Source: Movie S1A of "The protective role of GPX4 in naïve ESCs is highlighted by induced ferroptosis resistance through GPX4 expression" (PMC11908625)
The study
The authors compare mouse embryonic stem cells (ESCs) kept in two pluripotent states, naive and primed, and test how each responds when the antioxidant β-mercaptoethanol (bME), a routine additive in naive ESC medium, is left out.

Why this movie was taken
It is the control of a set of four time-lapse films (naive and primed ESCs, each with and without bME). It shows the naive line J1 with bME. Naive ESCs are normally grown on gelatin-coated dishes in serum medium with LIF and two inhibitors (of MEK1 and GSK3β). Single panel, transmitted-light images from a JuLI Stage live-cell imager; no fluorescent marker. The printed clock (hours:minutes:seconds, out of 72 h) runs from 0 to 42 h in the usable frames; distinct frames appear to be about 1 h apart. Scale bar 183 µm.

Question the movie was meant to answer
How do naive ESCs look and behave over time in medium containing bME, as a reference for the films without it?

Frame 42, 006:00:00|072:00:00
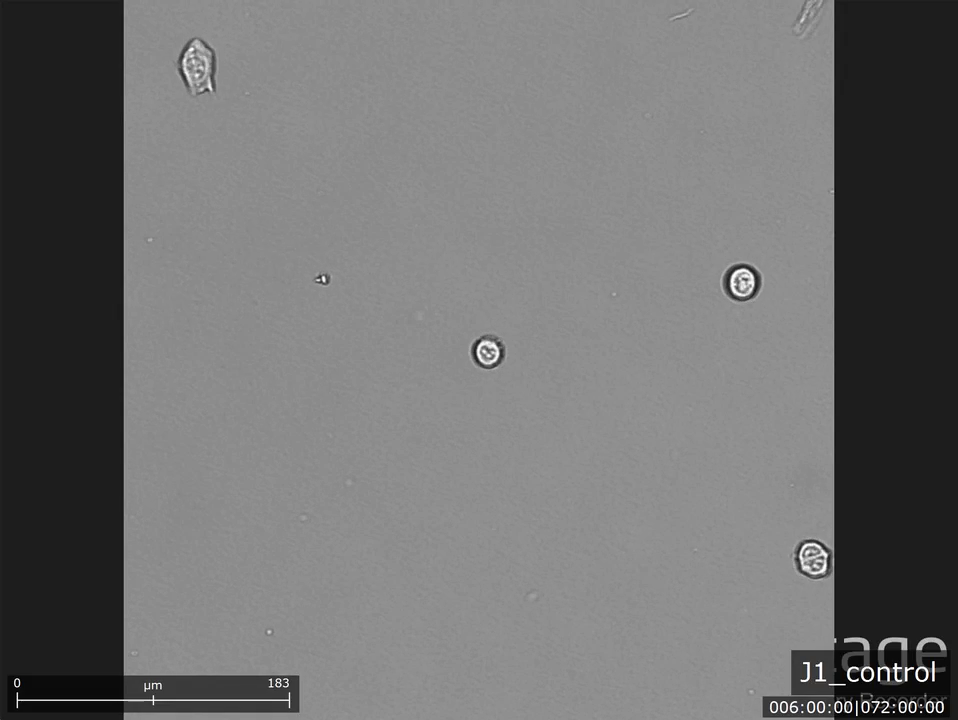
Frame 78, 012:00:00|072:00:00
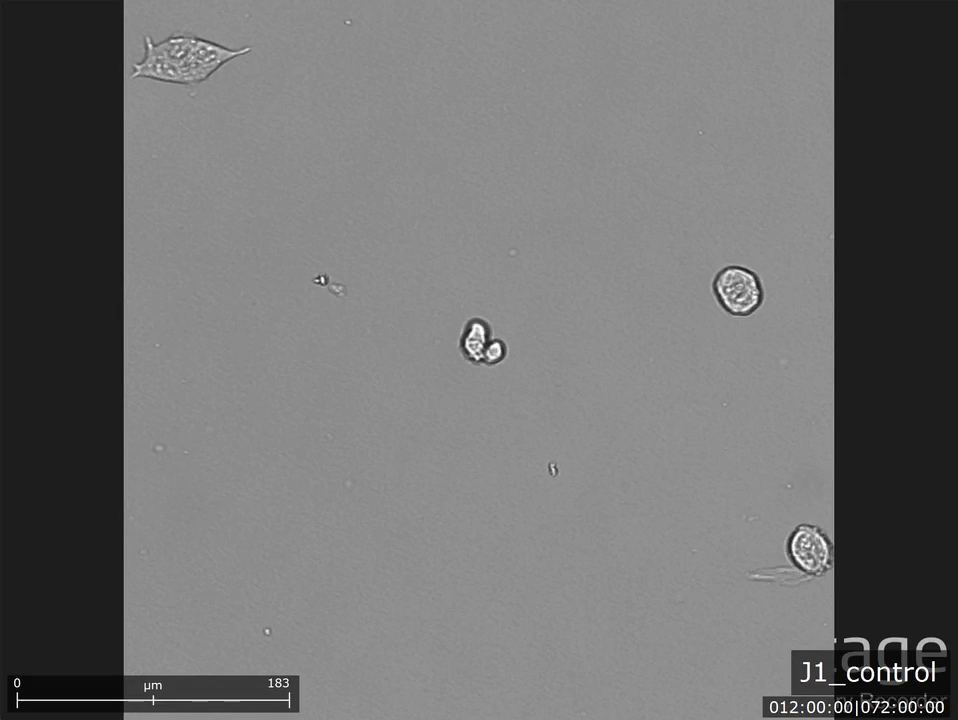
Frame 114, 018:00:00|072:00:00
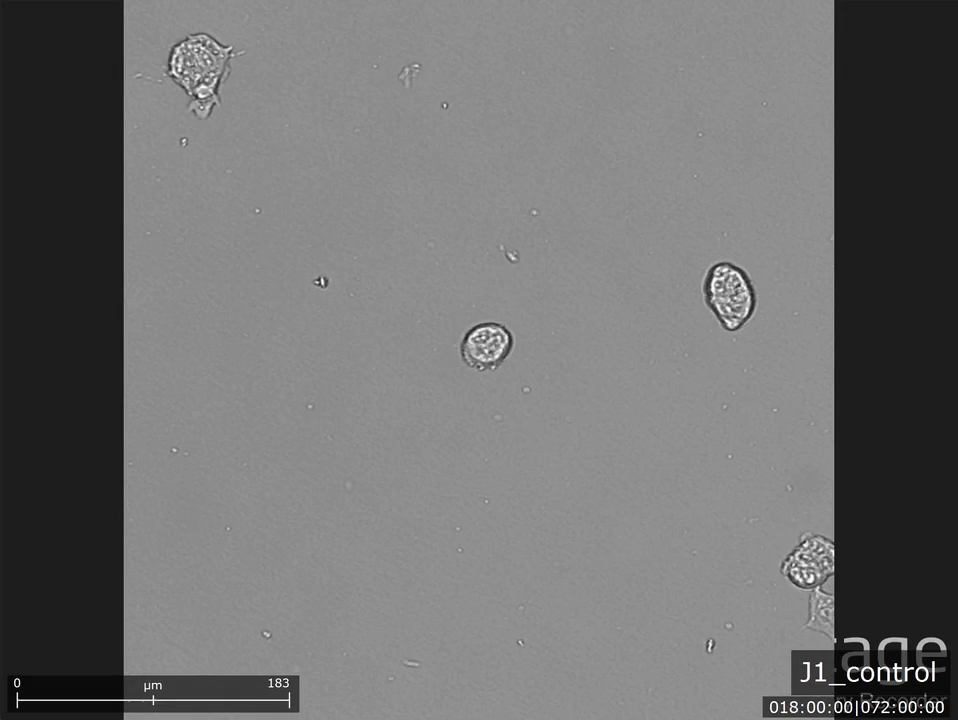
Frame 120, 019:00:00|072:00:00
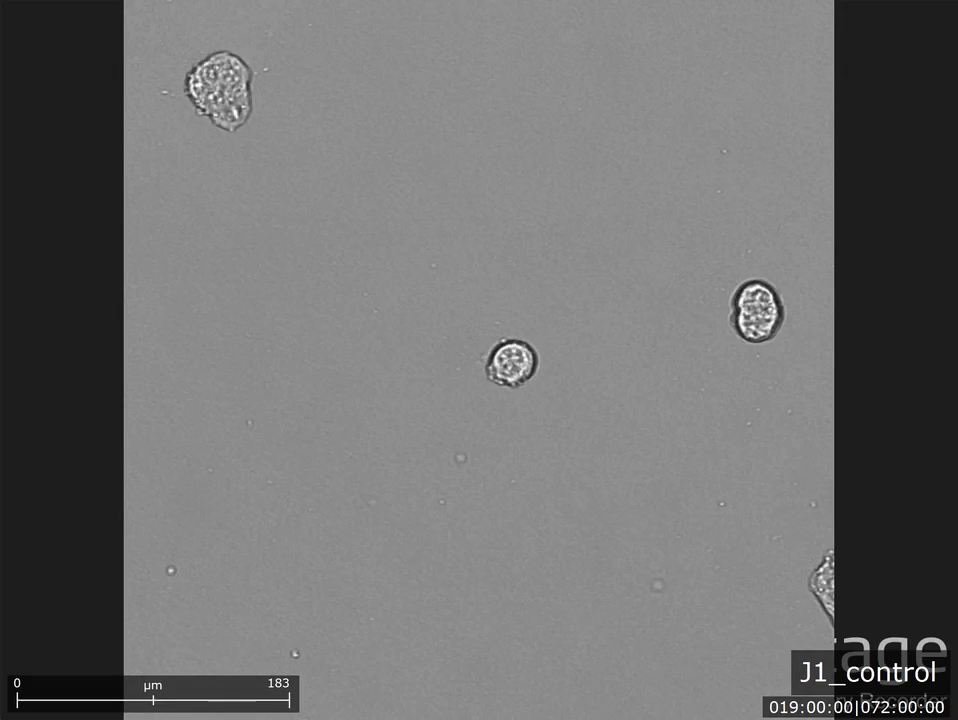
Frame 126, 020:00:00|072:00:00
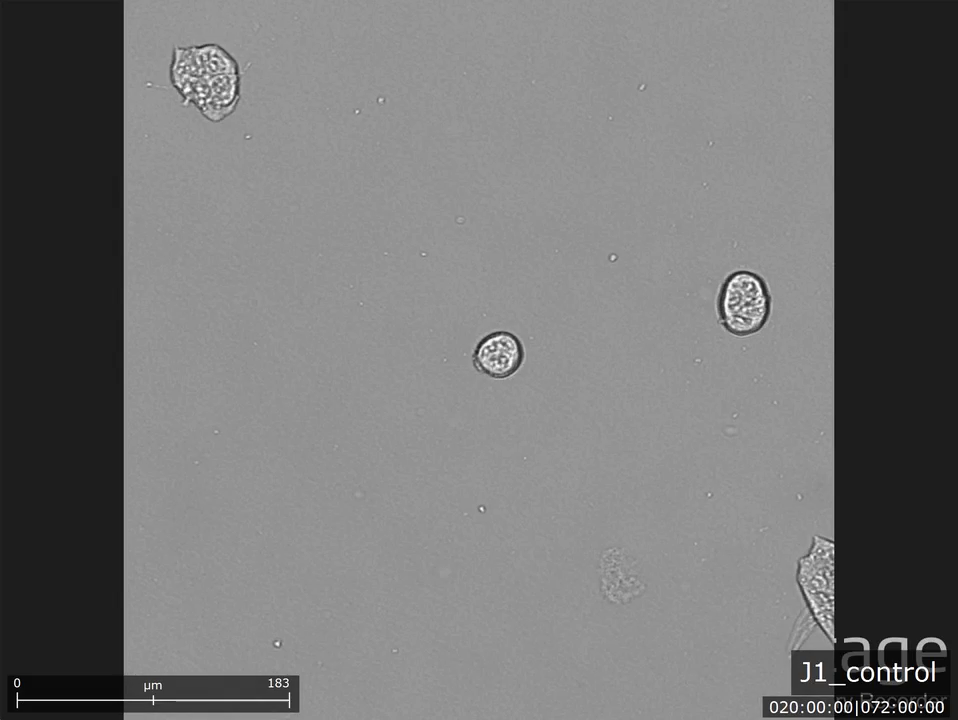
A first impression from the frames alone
Separate clones keep a regular 8–10 h lobing rhythm with a fixed phase offset, which points to an internal clock rather than a shared disturbance. The frames and earlier notes place lobing in the right-hand group at about 7, 16–17, 25–26, 34–35 and 42 h. The upper-left group lobes at about 8, 17, 25–26, 33–34 and 42 h. These two groups never touch, yet stay within about an hour of each other. The central group lobes at about 12, 21, 29–32 and 38–40 h, so it stays roughly 4–5 h behind in every round. It does not join the others' episodes, so a dish-wide trigger such as temperature, light or medium is unlikely. The apparent disturbance at 18–20 h did not reset any phase. Episodes also lengthen, from about one hourly frame in the first round to about 2–3 h later, as expected if sister cells drift slowly out of phase. Inference: this is the cell cycle, inherited with small variance over four or five rounds and faster than the usual 12–14 h doubling. The notes described the rhythm but not the agreement between clones or the stable lag.

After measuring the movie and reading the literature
Stem cell colonies divide in roughly nine-hour rounds
In one film, three of four small mouse stem cell colonies bulge about every nine hours, each keeping its own starting time, most likely because cells descended from the same founders are still dividing nearly together, which is already known for these cells.

What counts against the claim comes first. No nuclear marker exists, so mitosis is inferred. An automatic outline test finds a period in 2 of 3 measurable groups (8.5 h in the central and right groups) but not in the upper-left (p = 0.93). The edge-cut fourth group keeps the beat for three episodes and then lobes off-beat at 28 h. Growth falls short of exact doublings in 3 of 3 groups.

The film has 42 distinct hourly images over 42 h. In crops of every hour each group is mostly smooth, then throws out bright lobes and flattens again. By eye, onsets are 8, 17, 25, 33 and 42 h upper-left; 7, 16, 25, 34 and 42 h right; 12, 21, 29 and 38 h centre. Thirteen intervals, two from the edge group's regular part, average 8.7 h with SD 0.48 h, little more than hourly rounding. The centre trails by 4.5, 4.5, 4.0 and 4.5 h. The observation therefore stands by eye in three of four groups.

The ordinary explanation is division of related cells. The central group's first episode is a single cell becoming a doublet, and its volume proxy then grows 13.6-fold over four rounds, against 16 expected. The right and upper-left groups imply slower doubling, 10.9 and 10.5 h. Central episodes are longer in later rounds, though not steadily.

The stable lag adds little: groups with equal periods keep whatever offset their first divisions gave. Two of three groups fall within 1 h by chance in 57% of draws, three of four in 13%, so partial synchrony from plating is open. A trigger for every episode is unlikely because the centre never joins, and a stage and brightness jump at 19-20 h changed no schedule. Central and right founders began at similar size, but the central one grew less by 6 h; two cells prove nothing.

No other film tests the rhythm. The bME-depleted film shows lobing at 8 and 23-24 h in one group and 12-13 and 24 h in another, then death, which does not support 9 h there.

The source paper is silent in the passages read; Fig. 1E shows the 12 h doublet, and Figs 2, 6 and S4 show no rhythm. PMC5833898 already reports a mouse ESC clone dividing synchronously at 10 and 9 h intervals, with weakening synchrony. What remains is that an unlabelled colony outline can show this, in one field of four groups.

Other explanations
1. Dish-wide trigger for every episode: about 3%. Against: 1 of 4 groups (central) is 4-4.5 h away in 4 of 4 rounds; the 19-20 h jump resets none. For: the other three coincide within 1 h in three rounds.
2. Founders partly synchronised by plating, then free-running: about 30%, compatible with the division reading, not an alternative to it. For: three of four groups coincide. Against: chance gives any three of four in 13% of draws, any pair of three in 57%; the edge group goes off-beat at 28 h. Agreement of upper-left and right is therefore weak evidence.
3. Non-mitotic contraction, blebbing or stress: about 6%. For: some lobes look bleb-like, mitosis is unmarked, growth falls short of exact doublings in 3 of 3. Against: the doublet in 1 group, large growth in 3 of 3, no obvious cell loss.
4. Focus or stage artefact: about 1%. Against: one group lobes while others in the same image are smooth.
5. Coupling between colonies holding the lag: under 1%; equal periods already give a fixed lag.

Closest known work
- PMC5833898 (opened), nearest: mouse ESC clone in maintenance medium divides at -16, -6 and about +3 h (10 and 9 h apart), 'synchronous divisions', weakening over rounds. Same: period, clone synchrony, spreading. Differs: E-cadherin surface, LIF/BMP4, single cells, no colony outline, no between-clone lag. Left as new: only that the unlabelled colony outline shows it, in 3 of 4 groups by eye.
- PMC6541595 (opened): 2i+LIF colonies over 45 h, sister cycles highly correlated; median 13.25 h, 11-14 h quoted for FBS/LIF, 10.5 h on differentiation. Differs: slower in self-renewal.
- PMC7018508 (opened): cycle lengths correlate to second cousins, including mouse ESCs; no colony shape.
- PMC8349555 (opened): naive 3D colonies, round metaphase cells, divisions at the colony edge; no rhythm in passages read.
- PMC13473582 (opened): human marrow stromal clones, strong early division synchrony; other cell type.
- PMC4320234 (opened): FUCCI in single ESCs; no synchrony found in passages read.
- PMC5658514 (abstract only): 2i lengthens G1.

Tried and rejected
First segmentation merged the right group with the label box and missed the upper-left; redone with overlays masked. A ring-based founder-size measure failed and was replaced by local segmentation, which ended the idea that the late founder simply began smaller: 378 against 399 um2 at 0 h. Automatic periodicity failed for the upper-left group (p = 0.93). mmc3 clumps abandoned for low resolution. Searches for colony lobing as a division read-out found no direct match.

